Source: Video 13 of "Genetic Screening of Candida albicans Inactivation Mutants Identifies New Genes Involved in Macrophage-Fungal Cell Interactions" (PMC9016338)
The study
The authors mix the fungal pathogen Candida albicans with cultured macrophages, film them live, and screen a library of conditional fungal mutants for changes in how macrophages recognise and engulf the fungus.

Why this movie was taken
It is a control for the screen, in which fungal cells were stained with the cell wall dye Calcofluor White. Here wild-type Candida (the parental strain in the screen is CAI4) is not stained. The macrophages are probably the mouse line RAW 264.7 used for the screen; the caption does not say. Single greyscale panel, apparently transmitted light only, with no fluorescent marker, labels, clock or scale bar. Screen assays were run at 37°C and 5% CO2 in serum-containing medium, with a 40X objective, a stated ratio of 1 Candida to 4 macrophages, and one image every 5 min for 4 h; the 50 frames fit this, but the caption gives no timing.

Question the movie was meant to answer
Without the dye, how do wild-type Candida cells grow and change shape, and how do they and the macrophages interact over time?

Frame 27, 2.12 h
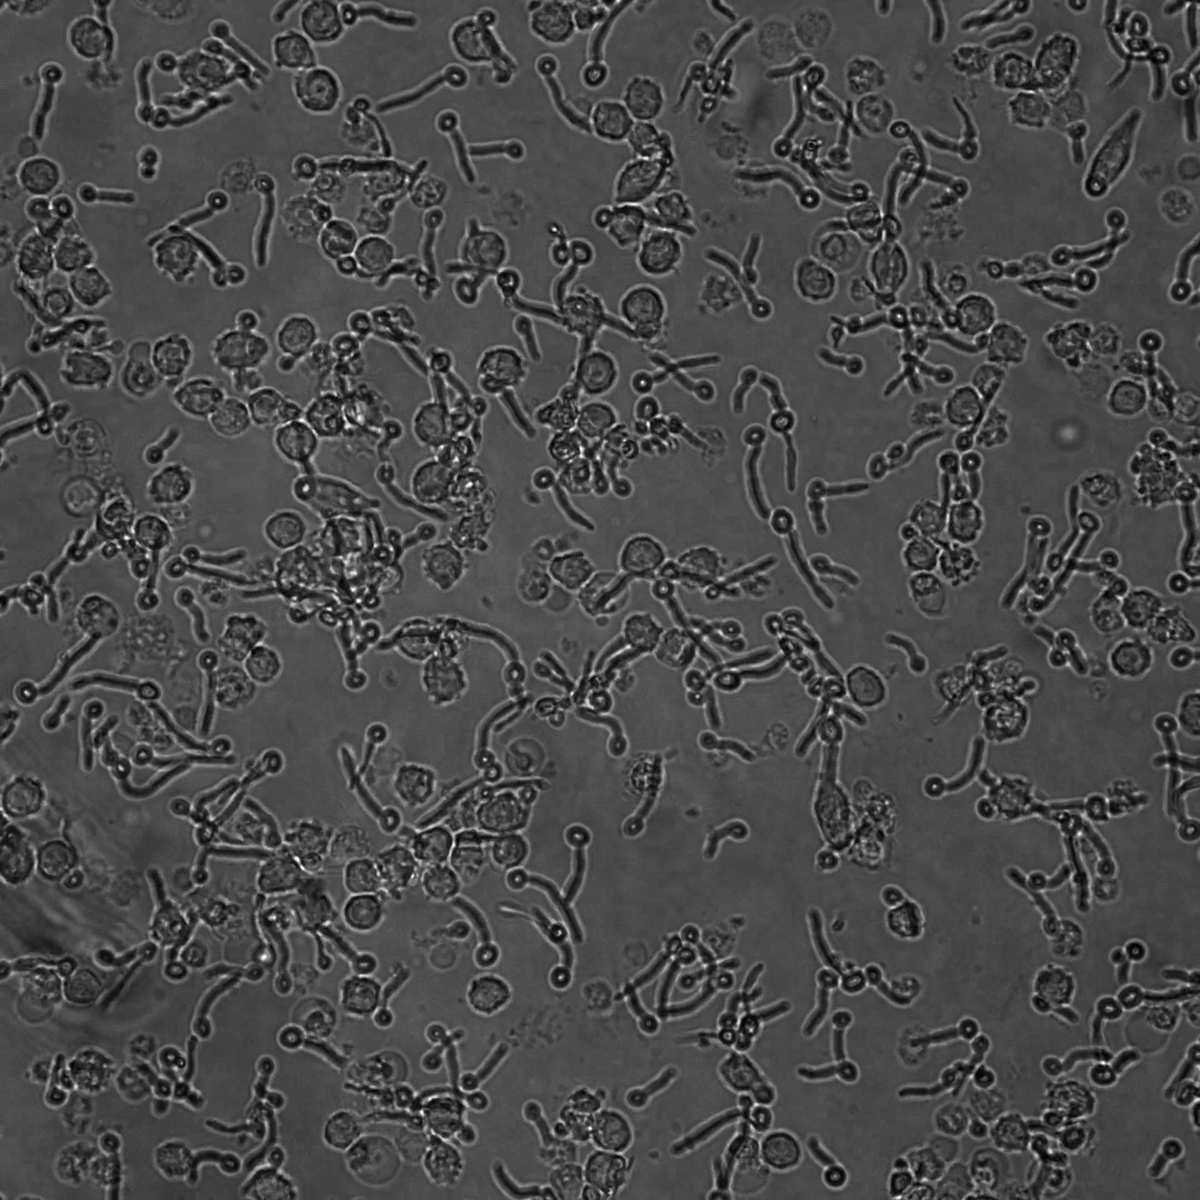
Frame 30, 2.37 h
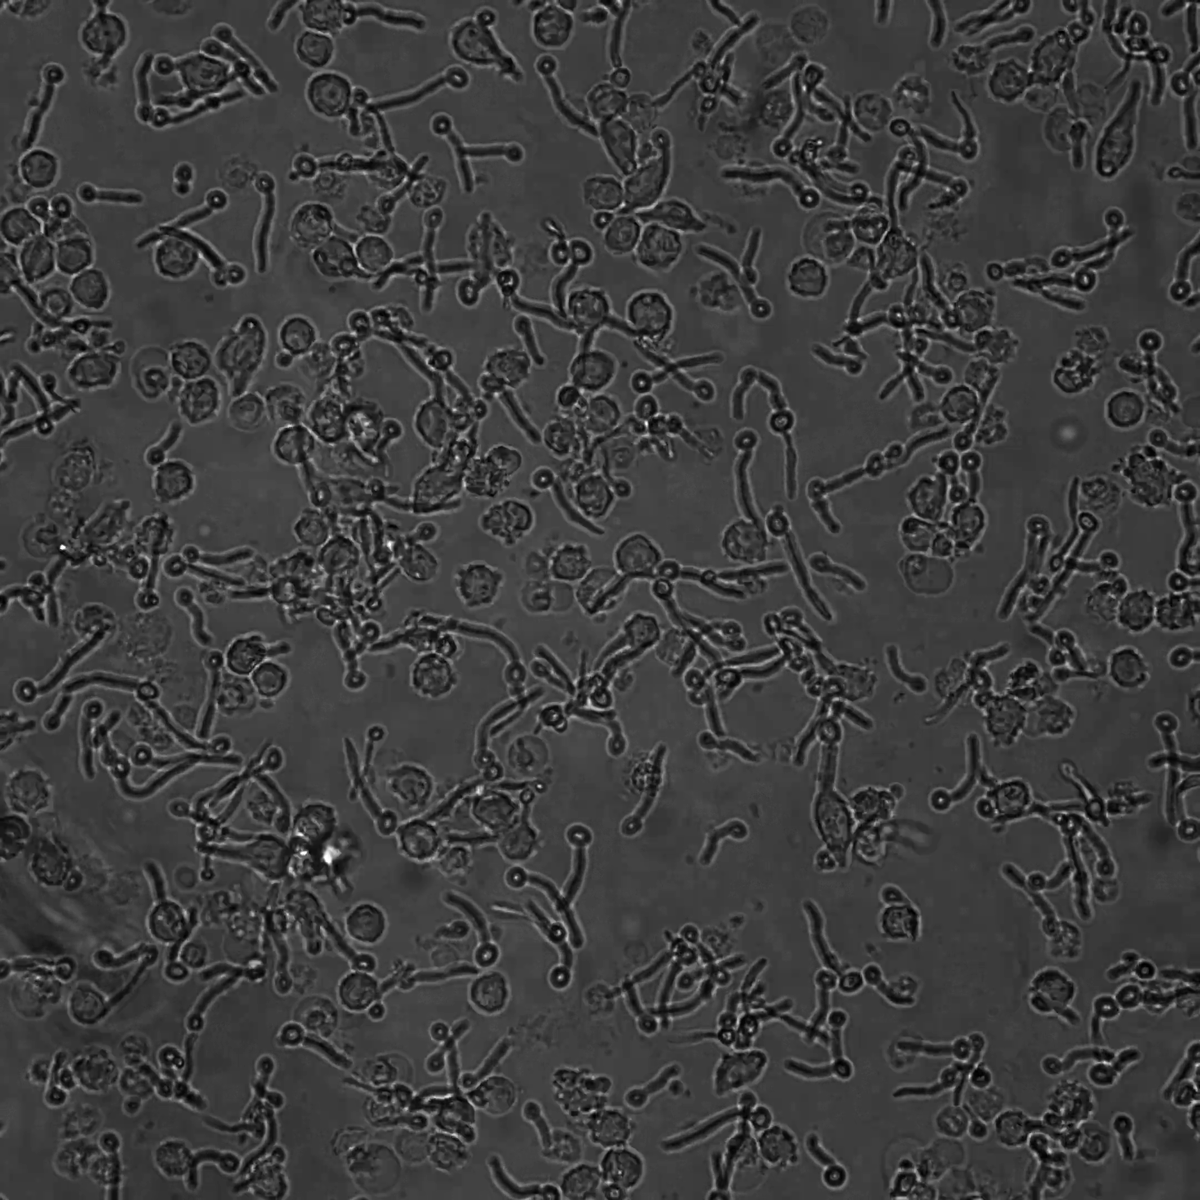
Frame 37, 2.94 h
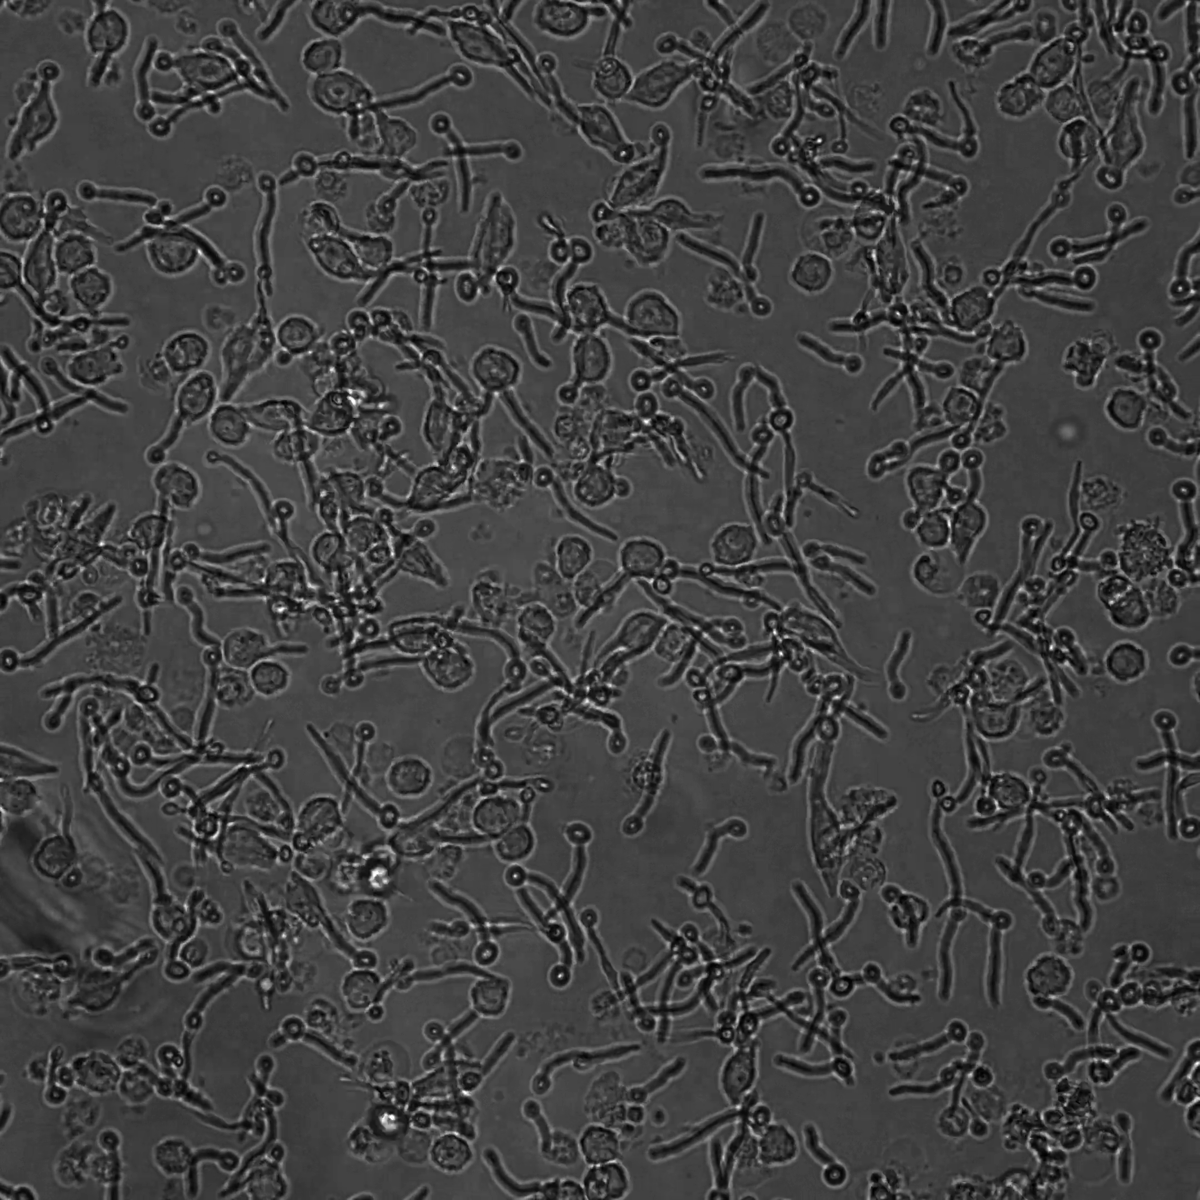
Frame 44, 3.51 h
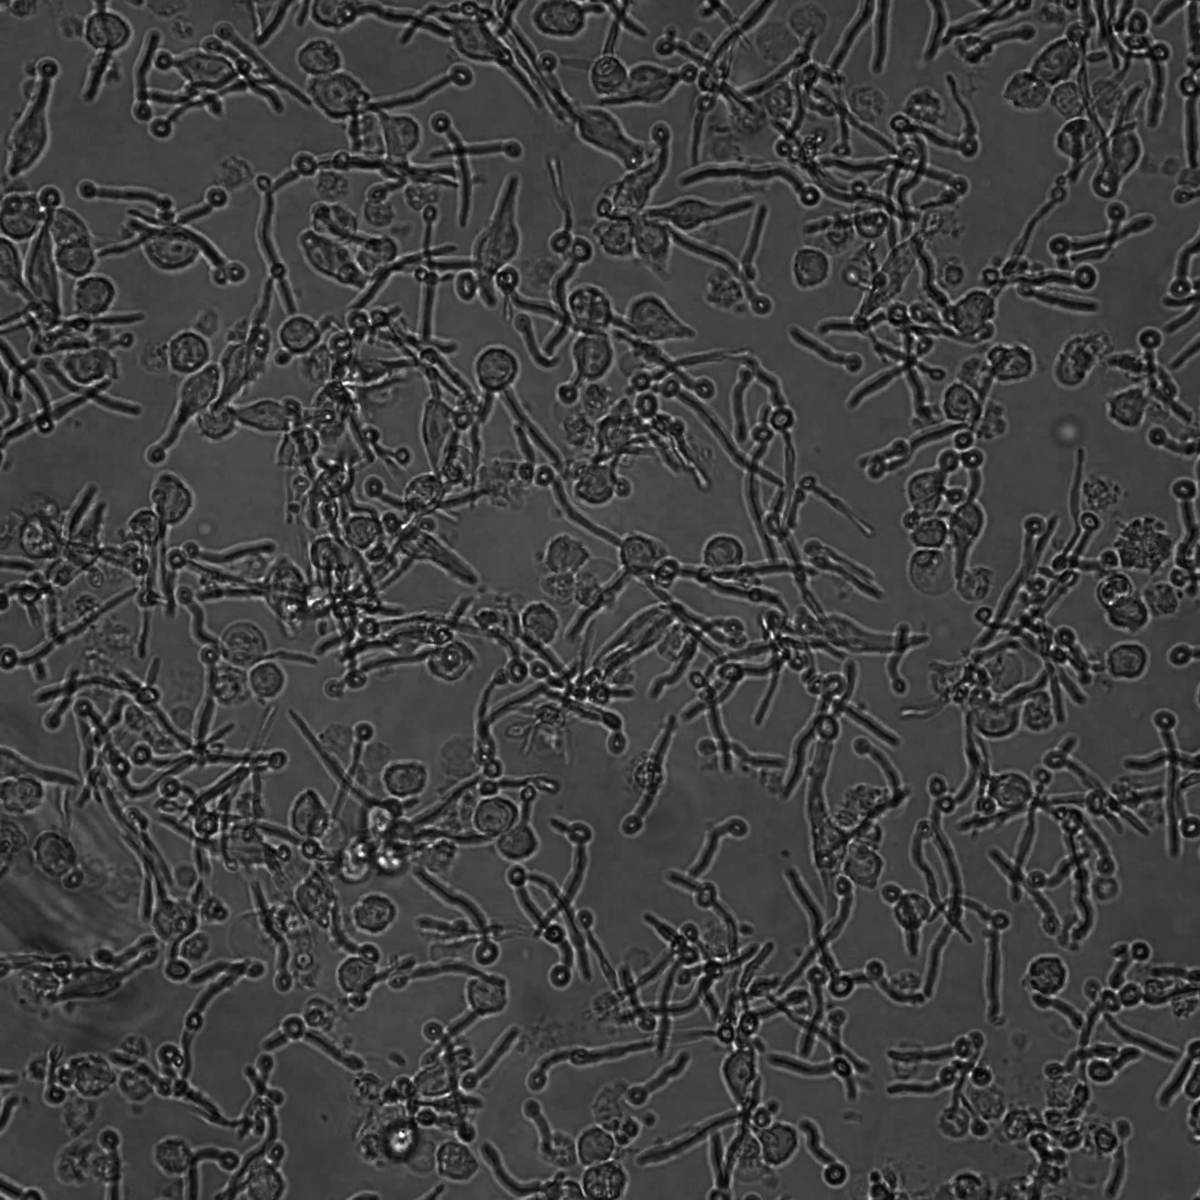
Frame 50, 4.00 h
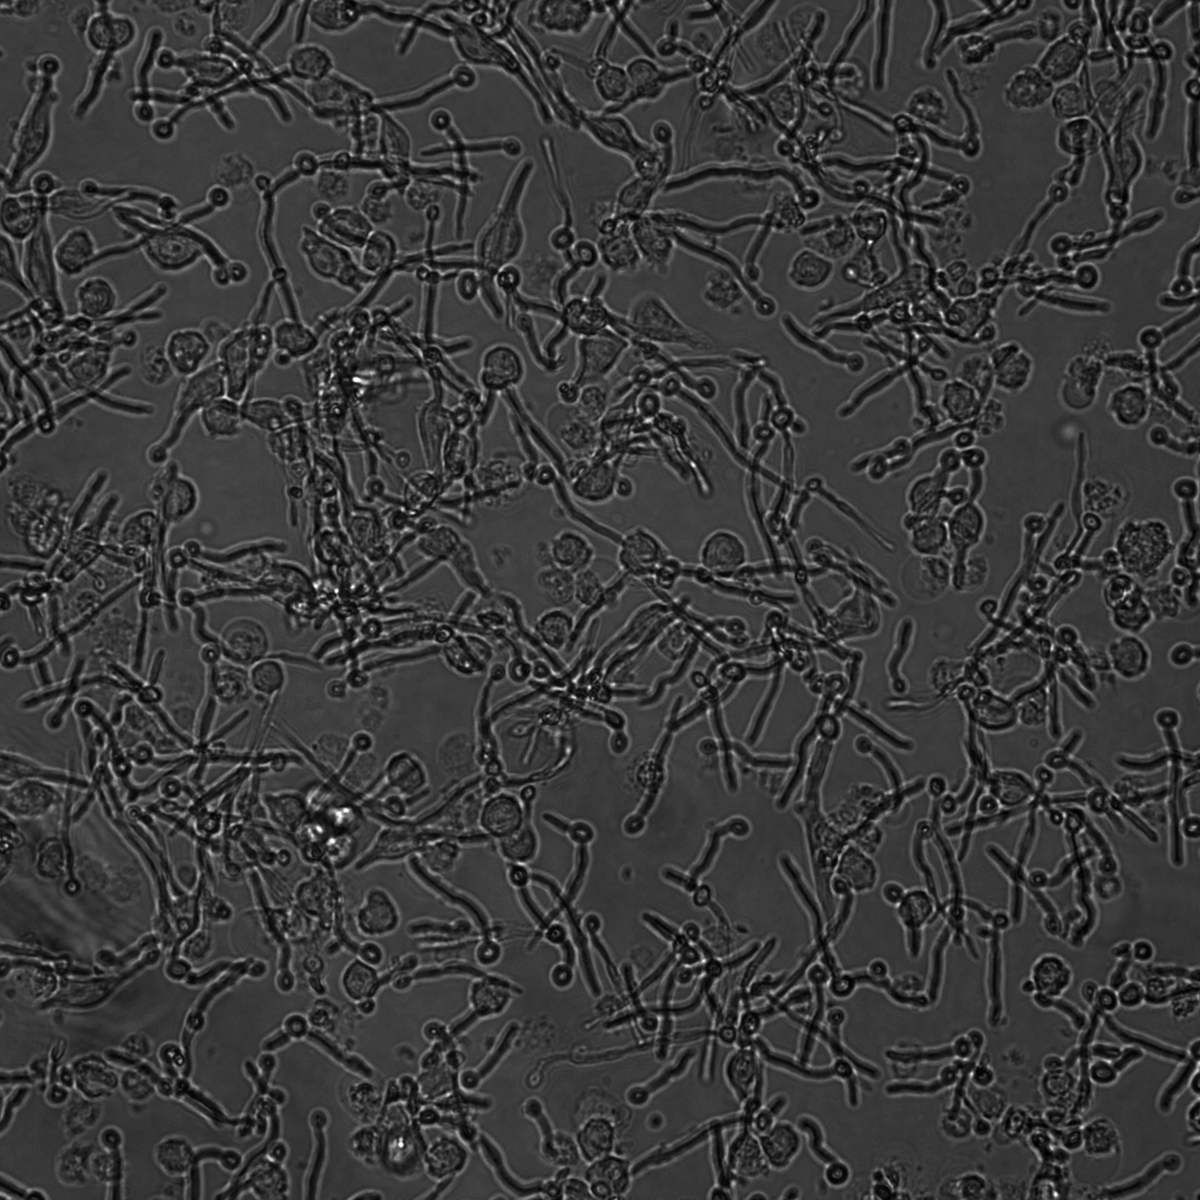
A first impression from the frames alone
A round tangle becomes a straight cable of parallel filaments, and one germinated yeast joins it within about 5 min. Seen: the aggregate is a compact, roughly round tangle until about 2.45 h. At 2.86 and 2.94 h a germinated yeast stands out in the open space beside it. At 3.02 h it is gone from that space and filaments lie side by side in a nearly straight column, which persists with macrophages embedded in it to 4.00 h. That move is far faster than the tip growth seen elsewhere. Inference: whole filaments rotate and line up, through macrophage pulling, lateral adhesion between hyphal walls, or release of stored bending. The notes mention the swing but not that its product is an ordered bundle. Parallel alignment could raise local wall density and make enclosure harder, or it could be macrophages packing filaments.

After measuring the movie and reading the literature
Tethered Candida filament swings against a mixed clump
In one clump of fungi and macrophages, a chain of Candida filaments appears, turns slightly and vanishes within about 15 minutes, but the clump does not become an unusually ordered cable.

The cause of this event could not be tested: there are no inhibitors, adhesin mutants, fungus-only movies or faster sampling. What follows rests on one event in one clump.

Wild-type Candida germinates among macrophages and by about 2 h forms mixed clumps. The first reader saw one clump change from a round tangle to a straight cable as a germinated yeast joined it within 5 min.

The fast event is real. Frame 35 shows empty space left of the clump. In frame 36 a hyphal chain fills it, its lower end in the clump; it remains in 37 and is gone in 38. One yeast tracks over that step and moves about 13 px; measured from a hand-set base, the chain turns 6-8 degrees with nearly constant length. The foot of its stalk also shifts, so this is not a perfectly fixed pivot. Surroundings are still: frame shift is at most 0.3 px, and none of 266-272 matched patches (of 300) per step moves 12 px. The only tracked step is away from the column. The return is inferred from faint lines on the clump's edge, and neither yeast can be matched before or after, so much of the movement was probably out of focus.

The transformation into a cable is not supported. A vertical spine exists in frames 20-35. Orientation order in the column rises from at most 0.14 to 0.15-0.26, ordinary for this field (median about 0.24), starting when the oblique chain enters the box; the whole aggregate never exceeds 0.08 from frame 29. The measure finds 0.7-0.8 elsewhere. In the first reader's favour, the left edge rises to 0.20-0.32 by frames 42-50 and the upper column to 0.43-0.46, a modest gain still below the field's 95th percentile.

The best account is a chain attached to a three-dimensional clump, swinging into and out of focus and ending against or above its edge. Macrophage traction is plausible, but a floating chain, adhesion, elastic release or a local current remain possible. The exact sequence repeats in 0 of 3 other movies; related movements occur in 2 of 3, one chain turning between macrophages in Video 2 and one clump packing near-parallel filaments in Video 12. The paper's fungus-only figure also shows tangles and some side-by-side hyphae.

The parts of the paper and the figures opened (1, 3, 4) do not mention the event. Macrophages folding hyphae by actin and myosin is published. This looks like an ordinary mechanical event in a crowded culture, not evidence of a new form of hyphal ordering.

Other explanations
1) Floating chain touches and drifts off: about 0.2. For: absent at 35, unmatched at 38, foot of stalk moves, out-of-focus floaters exist. Against: lower end lies in the clump in both frames and lines appear at the edge afterwards.
2) Hypha-to-hypha adhesion as main driver: about 0.15. For: modest later edge alignment. Against: tracked step is away from the column, no progressive zippering seen; 5 min sampling cannot exclude it.
3) Release of stored bending as main driver: about 0.1. For: the upper hypha is curved. Against: curvature looks similar in 36 and 37.
4) Whole-field flow or stage drift: below 0.03. A local current on a free end is not excluded and is part of the remaining probability.
5) Tip growth: excluded for the appearance, about 180 px in one interval, by size alone; growth rate was not measured reliably.
6) Spliced or repeated frame: not supported; inter-frame differences at 35-39 are smooth, 6-7 grey levels.

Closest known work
Nearest opened: PMC8053999 (searched passages only): macrophages bend and fold Candida hyphae using actin and myosin II. Same: live imaging, macrophage force reshaping hyphae. Differs: folding of internalised hyphae, not swinging of an external attached chain. What is left as new is one unexplained swing.
PMC5897098 (abstract only): macrophages hold partly engulfed hyphae with an actin cuff. Same: grip on part of a long hypha. Differs: no whole-filament rotation in the abstract.
PMC10581180 (abstract only): hyphal folding and phagosome integrity; same distinction.
PMC9325999 (abstract only): Als3 aggregative activity; relevant to the adhesion rival, no alignment.
The search for parallel hyphal bundles gave no direct match, weak evidence of absence.

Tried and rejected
Frame registration for drift. A check returned no output, rerun as a check. Orientation order in boxes and a whole-field scan, with strongly ordered windows as positive control: column not unusual, although its left edge and upper part do rise. Difference maps for the chain's earlier position: none identified. Template search for both yeasts: B matched only 36-37, A never above 0.57. Automatic tip reading of a neighbouring hypha was inconsistent and is not used, so speed relative to growth is qualitative. Crops of three other movies.

